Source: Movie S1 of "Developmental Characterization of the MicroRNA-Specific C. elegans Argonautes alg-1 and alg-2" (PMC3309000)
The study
The authors examine two closely related C. elegans genes, alg-1 and alg-2, which encode the Argonaute proteins that work with microRNAs. They compare where and when the two proteins are made, which microRNAs they bind, and what they do in the embryo.

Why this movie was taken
It follows embryos from mothers that lack alg-2 and carry one deleted copy of alg-1 (alg-2(ok304); alg-1(gk214)/+). Two embryos are filmed together in one field. The lower one is the double mutant alg-2(ok304); alg-1(gk214), with no working copy of either gene of its own, though it may hold product supplied by the mother. The upper one is a sibling; its exact genotype is not given. This is transmitted-light imaging (it looks like DIC) with no fluorescent marker. The methods give one image per minute for 600 min, but the file has about 299 distinct frames, so the interval between them is uncertain. No clock or scale bar is visible.

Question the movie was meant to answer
How does development of the double mutant embryo compare with that of its sibling, in timing, shape and movement?

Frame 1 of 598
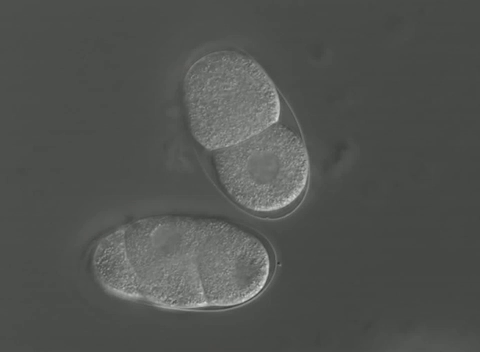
Two C. elegans embryos are developing inside their eggshells, each cleaving maternally supplied cytoplasm into founder cells of different size and fate without growing. In DIC, yolk and other granules give the cytoplasm its texture, while nuclei exclude them and appear smooth.

The sibling is at the two-cell stage. Its larger cell is most likely the anterior AB and the smaller one the germline-side P1, a product of the first asymmetric division. P1 still has a round, intact nucleus, whereas AB shows none; AB has probably broken down its nuclear envelope and entered mitosis, fitting its known habit of dividing before P1. The double mutant is further along, apparently around the four-cell stage, with several cells pressed together and at least one clear nucleus. The smaller end cell may be P2, but not every boundary is in focus.

This head start probably reflects earlier fertilization, so timing must be compared from matched stages. ALG-1 and ALG-2 load microRNAs and repress target mRNAs. The heterozygous mother could have supplied alg-1 product, and early cleavage runs largely on maternal stores, so normal-looking divisions here would not rule out a need for Argonautes. The test is whether the mutant later completes morphogenesis, elongation and movement.

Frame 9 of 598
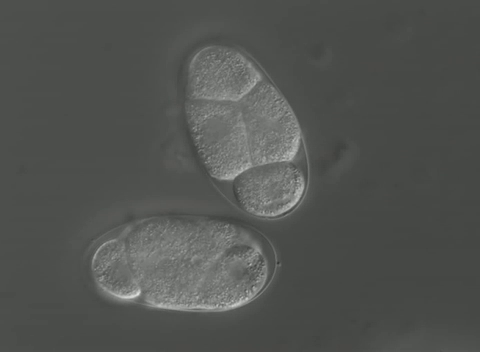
The sibling completes the second round of cleavage, and AB divides before P1, supporting the earlier reading that AB was already in mitosis. AB's furrow pinches off an anterior daughter, ABa, while the other, ABp, slides beside P1. P1's nucleus fades as its envelope breaks down; P1 then cleaves unequally into larger EMS and smaller posterior P2. The four cells now pack into a rhomboid, with ABp and EMS side by side and smooth nuclear areas returning. In other work, this AB lead reflects cell size and unequal cell-cycle regulators set by PAR polarity; P2's contacts with ABp and EMS permit Notch and Wnt signalling.

The double mutant also enters another division round: its clear nucleus disappears, the central boundary is lost, and a smaller rounded cell appears at one end. The AB daughters are probably dividing partly out of the focal plane, so I cannot count cells. Neither embryo shows arrest, as expected if maternal product suffices.

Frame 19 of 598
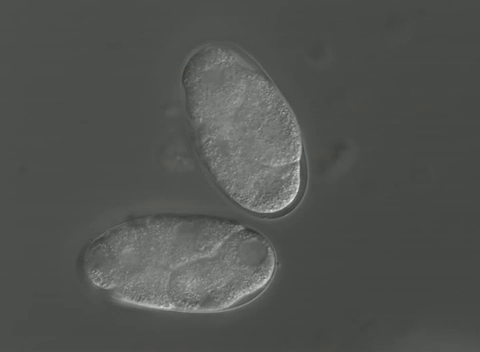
The sibling moves through a short interphase and probably begins dividing its AB daughters. Smooth nuclei reform in its four cells, P2 settles more closely against its two neighbours, and then the boundaries between the anterior and middle cells largely vanish, while one edge of P2 stays sharp. In other work ABa and ABp divide nearly together, before EMS and P2, with spindles oriented roughly left-right; division across the focal plane would blur their boundaries here, though a small focus shift could add to this.

The double mutant finishes the round it had started: at least three clear nuclei reform and new boundaries separate its cells. Its cycles are already staggered. A cell along one side loses its round nucleus as granules occupy its centre, suggesting mitosis, while the end cell keeps its nucleus and spreads into the free space beneath the eggshell.

The mutant therefore still rebuilds nuclei and re-enters division, probably using maternal stores.

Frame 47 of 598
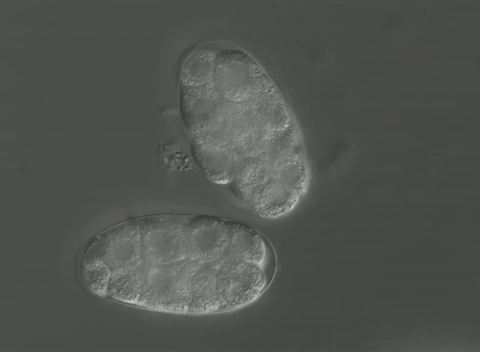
Both embryos keep partitioning a fixed volume of cytoplasm into smaller cells by alternating interphase and division. The sibling finishes the round begun earlier: furrows cut in along one side and beside P2, nuclei reform, and a small posterior cell appears, probably P3, with its sister C nearby. Many nuclei then blur again, and more, smaller cells with fresh nuclei emerge, including a pair at the anterior end. This fits AB descendants cycling faster than the germline lineage, as known from lineage studies.

The double mutant cycles similarly and probably keeps its head start. Cells at one end round apart, flatten together, lose clear boundaries, then resolve into a row of smaller nucleated cells. Changing cortical tension and adhesion probably drive this rounding and re-compaction. A small, granular cell at the opposite end could be a germline descendant, but one focal plane cannot establish its identity or a total cell count.

The mutant shows no cleavage arrest, so any Argonaute requirement is not yet visible at this level.

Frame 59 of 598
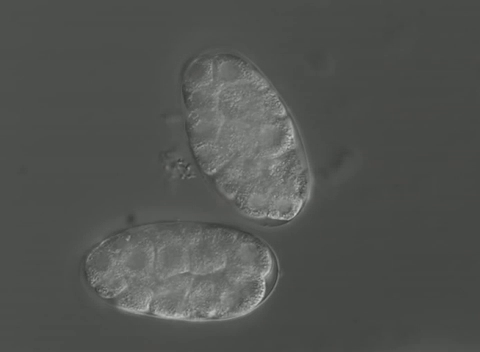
The sibling passes through another, largely synchronous mitotic wave. Most of its nuclei lose their smooth outlines as granules fill the cell centres, then reform in smaller cells: a sharply bounded anterior pair, a file along one side, and two at the posterior end. The gap beneath its eggshell closes along the flank and reopens at the posterior pole, probably because rounding and re-adhering cells redistribute the fluid around them.

The double mutant divides more piecemeal. One nucleus in its row disappears early and a new boundary soon separates cells near that end, while neighbours at the other end keep nuclei almost throughout. Its two rows become separated by a sharper, longer contact, probably as cells flatten together after division. Lineage-specific cycle lengthening at this more advanced stage could explain the asynchrony, without implying a defect.

Gastrulation normally begins at about 26 cells, but I see no clear ingression. Both embryos remain in cleavage, with no evident mutant failure.

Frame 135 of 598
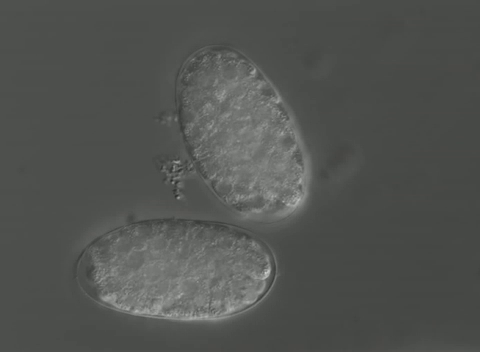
Both embryos advance from a few large blastomeres to a mass of many small cells through repeated division without growth. The sibling still rebuilds large, clear nuclei at the start of the interval, but its cell outlines then break up into a fine mosaic with smaller nuclei. The double mutant undergoes the same change. One of its end cells, with a clear nucleus, bulges between two neighbours into the fluid-filled space for some time, then no longer protrudes as the embryo's edge smooths. It may have divided, flattened or moved inward; its identity is unresolved. A lasting gap also opens at the opposite pole, suggesting that cells have packed more tightly.

In wild type, gut, germline and mesoderm precursors ingress over this period by apical actomyosin constriction, so gastrulation is probably under way, though overlapping cells hide it in this plane. Zygotic transcription should now contribute substantially. The mutant's continued proliferation argues against early arrest, but neither embryo has begun visible elongation.

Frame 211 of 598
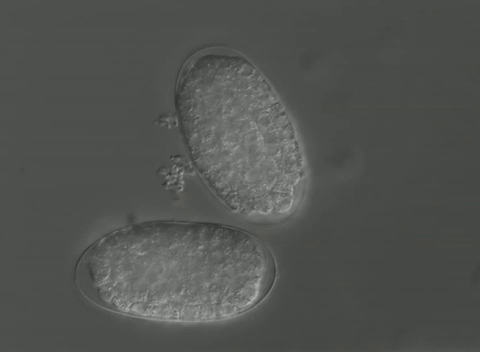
Both embryos move from cleavage into late proliferation and rearrangement, making many small cells before they change body shape. In each, the large clear nuclei and broad cell outlines give way to a fine, even granular texture. By the end, small cells line the sibling's flank and a thin layer crossed by short boundaries runs along one side of the double mutant.

The sibling draws back from its anterior pole, and fluid-filled space remains there. In the mutant, bulging cells with a notch between them at one end first recede, leaving an angular edge, then settle into a smoother, blunter contour. Adhesion and cortical tension are probably packing the cells together; ingression or rounding at division could explain the notch, but I cannot follow a cell inward.

In wild type, gastrulation finishes and epidermal precursors organize around this stage. The mutant reaches a similar-looking state, so no defect is evident, although fine internal arrangement is unresolved. Neither embryo shows ventral enclosure, elongation or muscle-driven movement.

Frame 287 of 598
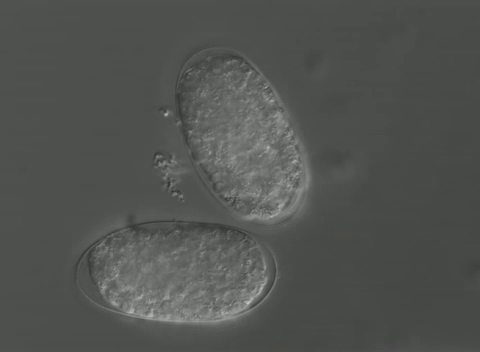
Both embryos stay ovoid and appear to be finishing the switch from proliferation to tissue organization. Their outer cells draw into a more continuous surface. The sibling's posterior notch fills in early and its contour stays rounded. The double mutant loses the short cross-boundaries along one flank, and its blunt, uneven ends become smooth curves, one spreading slightly further into the fluid-filled space.

In wild type, neuroblasts close the ventral cleft around this stage, and epidermal cells then intercalate dorsally and migrate ventrally to enclose the embryo. Similar rearrangements could explain the smoothing, but I cannot see epidermal junctions or a migrating edge, and simple re-packing would also fit.

From about midway, a shallow fluid-filled gap opens beneath the eggshell along the mutant's opposite flank and slowly deepens to a dip. It could be the first ventral indentation that precedes tail folding, though it is still too slight to call a body fold. The sibling's flanks are not yet indented, so the mutant shows no sign of having lost its lead. Neither embryo shows muscle-driven movement.

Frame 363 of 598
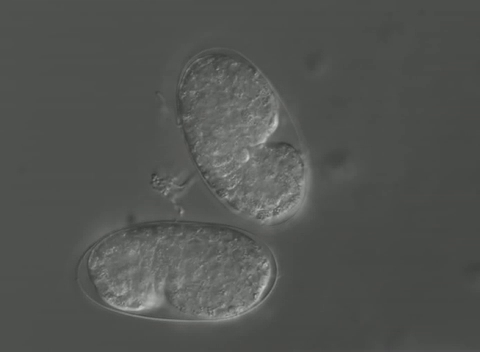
Both embryos begin elongation, and the double mutant bends at least as early as its sibling. The mutant's flank dip becomes a clear notch by about frame 300, when the sibling's flank is only starting to indent. The sibling's indentation deepens into a cleft from about 310, separating the larger anterior lobe from a posterior lobe, probably the tail folding ventrally, and it reaches a comma-like to early-fold shape. In wild type, this follows epidermal enclosure: actomyosin contraction, strongest in lateral seam cells, squeezes the embryo while circumferential actin bundles direct lengthening. A smooth, rounded body beside the cleft could be a rounding cell or an apoptotic corpse.

The mutant's notch fades from about 330 while a matching one opens on the opposite flank, at the same distance along the body. The simplest reading is that the embryo turns about its long axis over some 15 frames, carrying its ventral fold with it. The smaller lobe, probably the tail, lies at the end that held the small, germline-like cells. The mutant thus reaches a comma-like stage on time, so early epidermal contraction probably works. Neither embryo shows muscle-driven movement.

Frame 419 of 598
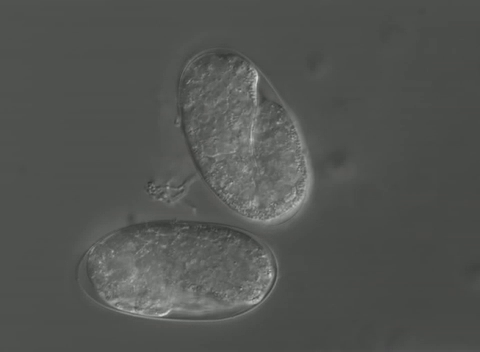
The double mutant's body-wall muscles start to contract, before its sibling's do. Until frame 395 its tail advances smoothly beneath the head lobe, covering about 60% of the eggshell's length, much like the sibling's and near a 1.5-fold shape. Between frames 395 and 396 the whole body jerks. It then shifts in almost every frame to about 410, with the tail swinging forward, slipping back and sometimes returning to an earlier pose. Such abrupt, reversible moves fit muscle twitching, which in wild type begins around the 1.7-fold stage [PMC13072950].

The sibling is still quiet, so this is not a focus or stage shift. It passes steadily from early fold to roughly 1.5-fold or a little beyond, its short cleft becoming a long seam between two body limbs, as epidermal actomyosin drives lengthening within a fixed shell.

By the end the mutant's tail lies no further forward than before twitching. Its muscle therefore forms and fires, but the fold does not gain from it. In spc-1 pak-1 embryos, muscle contraction makes a weak epidermis retract from 1.5-fold [PMC13072950]; something similar is possible here, though rolling could also hide the tail.

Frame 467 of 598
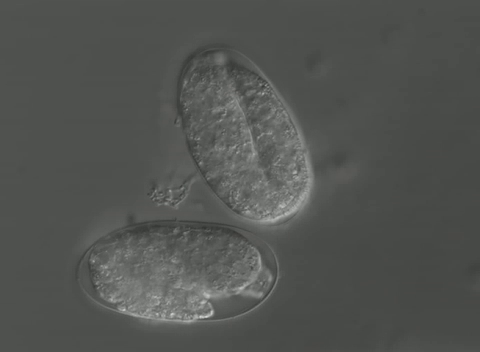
The sibling's muscles begin twitching at about frame 432, some 36 frames after the mutant's, and it keeps elongating to roughly two-fold. Its tail advances from beside the mid-body almost to the anterior pole, so a long seam divides two closely packed limbs that now shift between frames. Lengthening therefore continues smoothly across the start of muscle activity.

The double mutant keeps twitching, more weakly than at first, but does not match this lengthening. Tissue that is partly out of focus first fills much of its flank gap. From about 446 the tail is a blunt, sharply outlined lobe that creeps forward, though it remains well short of the head. The head end pulls away from the eggshell, leaving a clear protrusion there; for single frames the head refills that space and withdraws again, as expected of twitches. The protrusion could be stretched or bulging epidermis, or extruded material; no rupture is visible.

Muscle that contracts without lengthening the body suggests weak epidermal contraction or poor coupling between muscle and epidermis, but neither tissue is resolved. The visible lobe strengthens the case for impaired elongation over a fold merely hidden by focus.

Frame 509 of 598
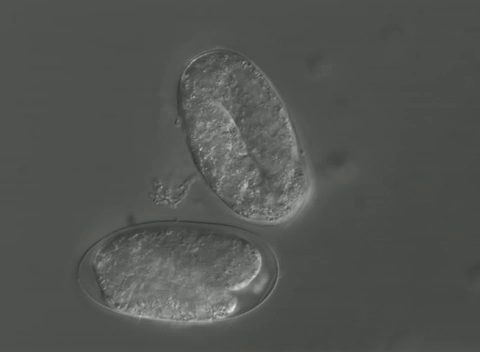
The sibling's muscle activity strengthens from twitching into rolling. Its two limbs change pose repeatedly: the anterior end narrows and refills, a small rounded end appears and vanishes there, a broad region swings across the pole, and the limbs then settle around a curved seam. These abrupt, reversible shifts fit body-wall muscle bending and turning the embryo, and in wild type muscle tension now helps the epidermis elongate past two-fold. I cannot measure its length because parts leave the focal plane.

The double mutant never repositions like this, yet it still twitches weakly: its tissue shifts and returns for single frames, most clearly near 482, 489 and 501. Its blunt tail lobe creeps along the flank by about an eighth of the eggshell's length, narrowing the cleft. The opposite end retreats into an angular edge, but by only about a fifth as much, so sliding alone is unlikely and the tail limb is probably lengthening slowly. The clear protrusion recedes, leaving a rounded end beside blurred material. Since muscle contracts, weak force transmission or a weak epidermis explains this slow elongation better than absent muscle.

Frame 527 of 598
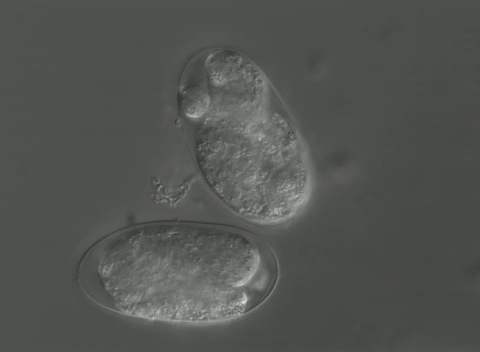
The sibling's body-wall muscles now drive vigorous, repeated rolling and bending. Its limbs take a new pose in almost every frame: the body withdraws from one pole and refills it, a narrow waist opens and closes, and a tapered end, probably the tail, appears beside the mid-body. A small rounded end finally lies near the anterior pole beside a narrower limb. This fits continued lengthening past two-fold, when muscle tension is known to cooperate with epidermal actomyosin, but the fold crosses the focal plane and I cannot stage it exactly.

The double mutant is far quieter, but not motionless: brief shifts that reverse within a frame or two persist, mainly near its posterior bend. Its small lobe creeps nearly level with the larger one, while the opposite end retreats by a similar amount and rounds off. Sliding or slow rotation could therefore account for much of this advance. The weakening twitches could mean that its muscles are failing, or are losing their grip on the epidermis; in eps-8 mutants, whose epidermal attachments fail, movement is normal at first and stops after elongation arrests [PMC2553197].

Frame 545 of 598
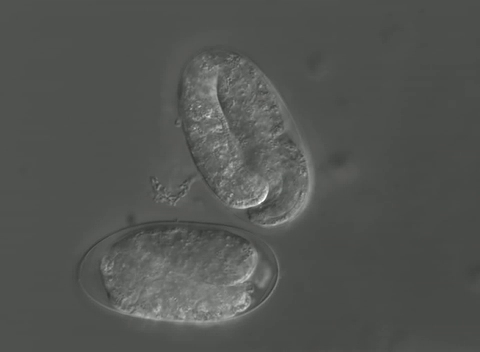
The sibling's muscles keep bending and rolling a body that now has to coil to fit. It turns between frames, briefly pulling away from either pole. Twice, a blunt limb lies along one flank and ends against a narrower segment curled around the posterior pole, while a notch marks another bend on the opposite flank. At least three overlapping body regions fit elongation beyond two-fold, perhaps approaching three-fold, though I cannot trace head to tail. In wild type, muscle tension acts through epidermal hemidesmosomes to drive this later lengthening.

The double mutant barely changes shape. Its broad lobe stays in place, while the smaller lobe's smooth tip becomes bumpy and advances only slightly; the opposite end withdraws a little. The surface change could reflect rounding or loosening cells, or rotation. Small reversible shifts near its posterior bend show that some muscle still contracts, though only weakly. With negligible net lengthening, the embryo looks close to elongation arrest. Passing cleavage and starting to twitch, yet stalling here, fits a zygotic Argonaute requirement in morphogenesis. Muscle is not simply missing; whether the epidermis, the attachment or muscle force fails first is unresolved.

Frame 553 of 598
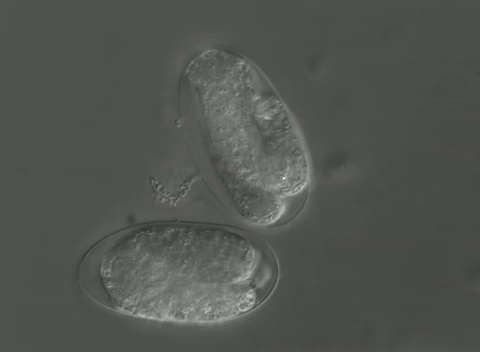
The sibling's body-wall muscles keep contracting along an already coiled body, so the embryo turns over within its eggshell between almost every frame. A long two-limbed pose gives way to a rounded end set apart at the anterior pole. Two blunt bends or ends then stack near the posterior pole, while a third rounded segment lies along one flank. The fluid space that opens beside the body shows it can pull away from the shell as it bends. This supports elongation beyond two-fold, but these are changes of pose, not measurable new lengthening.

The double mutant keeps its short, folded form, with only faint, isolated shifts. Its smaller lobe edges level with the larger one while the opposite end holds nearly still, so the change is local. Small rounded bodies now stand out at that lobe's tip and in the cleft; they may be loosely attached or dying cells, pointing to weak epidermal integrity or incomplete enclosure. Rotation could also expose them. No rupture is visible, and the elongation block remains the clearest difference.

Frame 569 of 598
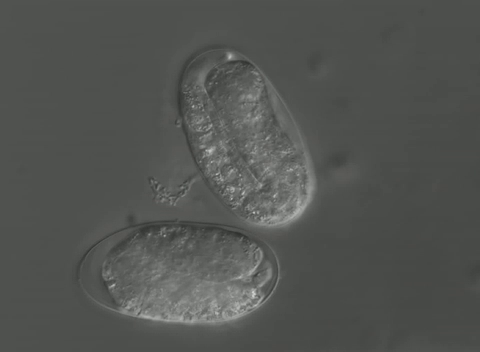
The sibling's body-wall muscles keep flipping its coiled body, and in the wild type such contraction depends on muscle firmly coupled to the epidermis. A blunt end crosses the mid-body, then gives way to a loop around a narrow central cleft. The embryo finally lies as two long limbs, one slender and one broader, separated by a smooth seam and withdrawn from the anterior pole. The slender limb supports elongation well past two-fold, but changing poses prevent a length measurement.

The double mutant stays short and folded, but a few weak, reversible twitches still move it, near 554 to 558 and again from 565. Late in the interval its larger lobe advances slightly into the fluid space and the cleft narrows, while the opposite end barely shifts. The rounded bodies at the smaller lobe's tip persist, then lose their outlines within about one frame during the last twitches, so they may simply have turned out of focus; they are weaker evidence for dying or detached cells. Near-arrest of elongation remains the firmer conclusion.

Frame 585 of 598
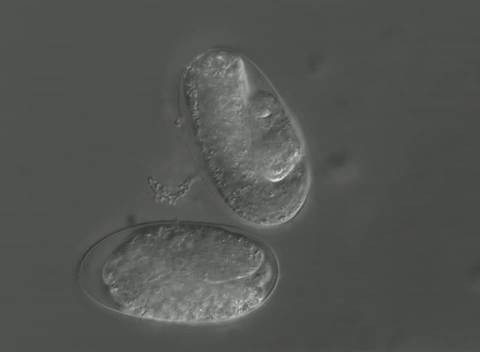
The sibling's body-wall muscles keep rolling a coiled body back and forth, with no measurable lengthening. The body repeatedly forms a loop around a narrow central cleft, leaves that pose as a flank notch separates a blunt end at the anterior pole, then returns to it. A small, sharply outlined end or bend next appears at the anterior pole. Finally, one long limb runs down a flank and curls around the posterior pole, with another blunt segment nested inside the curl. This packing fits a body well past two-fold, with muscle pull transmitted effectively through the epidermis.

The double mutant makes one last abrupt shift at the start of the interval and then falls still, with no reversible movement from about frame 571. It remains short and folded. The cleft between its lobes then becomes longer and more sharply outlined, while the opposite end rounds slightly without advancing. Slow settling or a small rotation explains this better than renewed elongation. Paralysis, muscle detaching from the epidermis, or the embryo dying could each end the twitching. Its cells still hold together, so the defect looks like stalled morphogenesis rather than collapse.

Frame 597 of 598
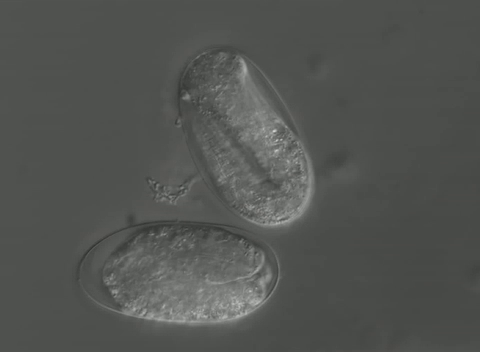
The sibling's muscles are still turning its coiled body over between frames. The loop around its central cleft opens, deforms and reappears; a small rounded end, possibly the tail tip, sits alone at the anterior pole for one image, then leaves. The final pose, with limbs folded along the shell and fluid beside a bend, again fits a body well past two-fold, without measurable new lengthening.

The double mutant holds its short, folded form throughout and does not twitch. Its lobes and opposite end do not advance, so the late cleft change noted earlier did not begin renewed elongation. A twitch shorter than the sampling interval could be missed.

Overall, the mutant began ahead, cleaved without arrest, bent and twitched before its sibling, then failed to lengthen and lost its movement. In other work, embryos without the mir-35 family arrest in early morphogenesis, and those without the mir-51 family have later elongation and organ defects [PMC7758728], so failed microRNA repression as maternal product runs down is a plausible cause. One embryo cannot prove it, nor show whether the epidermis, its attachment to muscle, or muscle force fails first.

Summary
C. elegans embryos first divide a fixed volume of cytoplasm, largely on maternal stores. Epidermal actomyosin then squeezes the ball of cells into a worm, and body-wall muscle helps complete its lengthening. Times are frame numbers. All 598 frames differ, and the sibling's pace fits about one minute per frame.

At frame 1 the sibling had two cells, while the double mutant was near four, a lead of roughly 13 frames by matched divisions. Both cleaved repeatedly (frames 9–59) and became masses of small cells by frame 135. They probably gastrulated around then, although I saw no clear ingression. Both smoothed their surfaces by 287.

The mutant's flank notch was clear by about 300, slightly before the sibling's at 310, and moved to the opposite flank at 330–347, probably as the embryo turned. The mutant's tail then advanced to near 1.5-fold. Its muscles began twitching at 396, before the sibling's at 432. The sibling reached about two-fold near 467 and was coiled by 545. The mutant's tail slipped back by 419, then crept forward as a blunt lobe. Its twitches weakened and ceased after about 570; it ended short and folded. Loss of microRNA repression as maternal product declines is a plausible cause, not one shown here.

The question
The movie answers this for one pair. In timing, the mutant is not delayed: it cleaves, bends (by 300) and begins to twitch (396) ahead of the sibling. In shape, it departs from the sibling after twitching starts, failing to lengthen while the sibling reaches two-fold and coils (419, 467, 545). In movement, it twitches for about 170 frames, never rolls as the sibling does, and is still from 571.

The exact fold stage and final fate remain unresolved, because the fold crosses focus and filming ends before hatching. Stillness could be paralysis or death. With one embryo, an unspecified sibling genotype and no rescue, the movie supports a morphogenesis requirement but cannot establish its cause.

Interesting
1. The mutant's fold stops progressing when its muscles start to pull. In vab-19 mutants, elongation is normal to two-fold and then stops, with detached muscles [PMC2553197]; spc-1 pak-1 embryos retract from 1.5-fold once muscle contracts [PMC13072950]. The mutant may likewise have weak epidermal actin or weak muscle attachment. Confidence is moderate. Imaging actin, hemidesmosome and muscle reporters, or removing muscle activity, could separate these.

2. The mutant's twitches fade and end at about 570, unlike embryos that never move. Muscle may detach, tire or die with the embryo. Confidence is high for the loss of movement, low for its cause. A muscle calcium reporter with a membrane marker would show whether muscle fires without moving the epidermis.

3. A clear protrusion appears at the head end by 467 and recedes by 509, and rounded bodies mark the tail lobe's tip around 545–566. They could be bulging epidermis, extruded cells or corpses. Confidence is low, because rotation could expose or hide them. Junction markers, with a cell-death reporter or ced-3 loss, could tell.

4. The mutant twitches 36 frames before its sibling, more than its 13-frame cleavage lead predicts. This may be chance or a slower sibling; confidence is low. Filming many genotyped siblings would test it.

